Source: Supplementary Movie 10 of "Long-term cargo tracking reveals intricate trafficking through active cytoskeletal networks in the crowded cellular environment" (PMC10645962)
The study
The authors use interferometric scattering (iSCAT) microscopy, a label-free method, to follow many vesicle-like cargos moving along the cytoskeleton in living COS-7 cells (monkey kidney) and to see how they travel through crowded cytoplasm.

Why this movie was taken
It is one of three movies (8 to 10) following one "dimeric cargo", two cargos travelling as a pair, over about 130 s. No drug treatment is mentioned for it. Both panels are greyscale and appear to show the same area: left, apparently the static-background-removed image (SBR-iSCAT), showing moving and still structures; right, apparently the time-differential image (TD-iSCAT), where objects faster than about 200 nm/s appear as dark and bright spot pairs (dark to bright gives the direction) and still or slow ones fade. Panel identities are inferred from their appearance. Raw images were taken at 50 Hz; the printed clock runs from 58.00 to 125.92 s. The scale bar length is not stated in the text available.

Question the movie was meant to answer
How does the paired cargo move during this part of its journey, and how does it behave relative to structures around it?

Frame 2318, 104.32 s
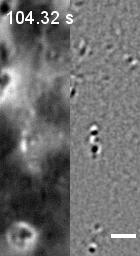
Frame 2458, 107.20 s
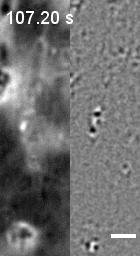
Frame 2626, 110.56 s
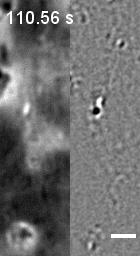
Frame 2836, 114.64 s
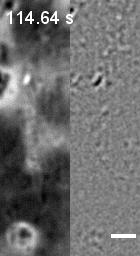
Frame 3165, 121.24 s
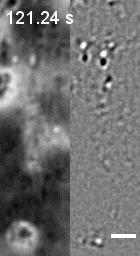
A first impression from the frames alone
The dimer stalls and turns oblique close to a visible crossing strand. Seen: a faint strand lying across the direction of travel is visible in the static-removed panel from roughly 87 s and is clear at about 91 to 106 s, well before the dimer arrives. At 112.4 s the dimer becomes a dim, arched, crosswise shape with a broad differential signal. It is a slanted bright body, nearly stationary, just short of that strand at 114.3 to 114.6 s, and it bursts onward at about 116 s. The notes guessed at a track crossing without tying it to this strand. Established: in other systems, microtubule intersections cause cargos to pause, pass or switch. Inference: a two-body cargo could bridge both filaments here and rotate in a tug-of-war before one side lets go.

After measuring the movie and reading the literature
Paired cargo tilts while slowing, cause unknown
In one passage of one cargo pair, the bright spot became bent, then stayed tilted about 30 degrees for two to three seconds while creeping forward, but the faint strand blamed for this was not shown to reach or hold it.

The cause proposed by the first reader could not be tested: there is no filament label, no height, and one passage of one cargo pair. What follows is therefore a description of 1 of 1 event.

The tilt is real. As the pair travels towards the cell body, fitted ellipses put its bright body close to the travel axis, with median tilt 6 degrees and 95th percentile 18 in 161 frames. Between 112.2 and 113.1 s it is a dimmer arch, at 113.2 s round, and then for 22 frames a rod tilted about 29 degrees, straightening by 117 s. The differential panel is oblique too, although it derives from the same raw images. The "stall" is only a creep of about 0.1 um/s, and smoothed speed in the arch window equals that of the rest of the track.

The strand is also real as an image feature, from about 74 s onwards. The link is weak. The arch forms 0.5-0.6 um before the strand's level. The creep does end at that level, but about 0.45 um beside the ridge's visible end, with no ridge in the gap. No cargo runs along it, which does not exclude an idle filament. Of two slow phases, one (118-121 s) has no tilt.

An alternative is that the pair folded. At 102-106 s a dim leader rides 0.50-0.59 um ahead, with two differential dipoles; by about 113 s there is one. A spot 0.35 um ahead at 111.8 s coincides with one end of the arch. But from 106.7 s the signal ahead is no stronger than the fit residue behind, and it sinks to noise at 110.3-111.4 s, so the leader was not followed into the event. Folding remains an inference at about one in three. An optical contribution to the arch is almost as likely.

Other movies do not settle it. The same dimer is aligned in Movie 8 (81 frames, p95 13 degrees) and may tilt 14-36 degrees near its slow turn in Movie 9, where another cargo contaminates the fit. Neither passes the strand.

The paper plots this track in Fig. 4, with a matching kink, and says only that the pair persistently propagated. Its own supplementary figures show another dimer rotating in a U-turn and another waiting at an inferred intersection. A nanorod-bearing vesicle elsewhere turned in a pause before leaving. What is left is one extra, undescribed tilt without reversal: a new case of a known kind. Labelled filaments and many passages would be needed to find its cause.

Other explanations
1. First reader's tug-of-war bridging the visible strand: about 10%. For: the creep ends at the strand's level. Against: shape change begins 0.5-0.6 um earlier; the ridge is not visible within 0.45 um of the dimer; no cargo runs along it in the y 71-79 strip over 68 s, so it is not shown to be a track; 1 of 2 slow phases has no tilt. Absence of traffic does not exclude an idle filament.
2. A hidden track or obstacle as the local cause: about 35%, overlapping the best explanation. For: active lanes flank the site at x 15-20 and 33-45 with the dimer masked. Against: no crossing lane is resolved at (27, 75-90).
3. Optical effect (interference phase, bright neighbour, background residue): about 30% for the arch, about 15% for the later tilt. For: amplitude dip, aspect near 1, symmetric fit residuals. Against: the tilt is stable over 22 frames and the differential signal is oblique too, though both panels come from the same raw images.
4. Overlap with a pre-existing static spot: about 8%. Contrast at (26,89) was 2-15 at 106-111.5 s, so a weak spot may exist; it rose to 26 only just before arrival.

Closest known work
Nearest opened: PMC10645962 (source), whose Supplementary Fig. 19 shows a dimer rotating during a pause and U-turn and whose Supplementary Fig. 18f shows a dimer held at an inferred intersection. Left as new: one undescribed tilt, without reversal, in the Movie 10 dimer.
PMC5638882 (passages opened): a nanorod-bearing cargo in A549 cells turns during a 0.8 s pause, read as track switching. Same: re-orientation in a pause, then departure. Differs: one vesicle, 3D angles, no visible strand.
PMC5461480 (passages opened): liposomes at actin intersections in vitro, 62% straight, 33% turn; no cargo orientation in the passages read.
PMC3573032 (abstract opening only): simulated switching and tug-of-war at crossings.
Gu 2012 (rotation at pauses in axonal transport) and Balint 2013 (microtubule intersections) are known only from a reference list; not read.

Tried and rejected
- Strand as a trail left by the dimer: rejected, visible by about 74 s and still present at 122 s.
- Strand as an active track: no cargo seen moving along it; idle filament not excluded.
- Same strand in Movies 8 and 9: only weaker ridges at y 81-89 (contrast 4-14).
- Pre-existing spot alone causing the arch: contrast 2-15 before arrival.
- Lead-to-rear spacing after 106.7 s: not reliable, equal residuals ahead and behind; after 112 s only noise-level peaks.
- Movie 9 as a rotation control: two cargos mixed in the fit; its 14-36 deg tilts near a slow turn, if real, make tilt less unusual.
- Not run: 50 Hz tracking, height estimate, labelled filaments, many passages.

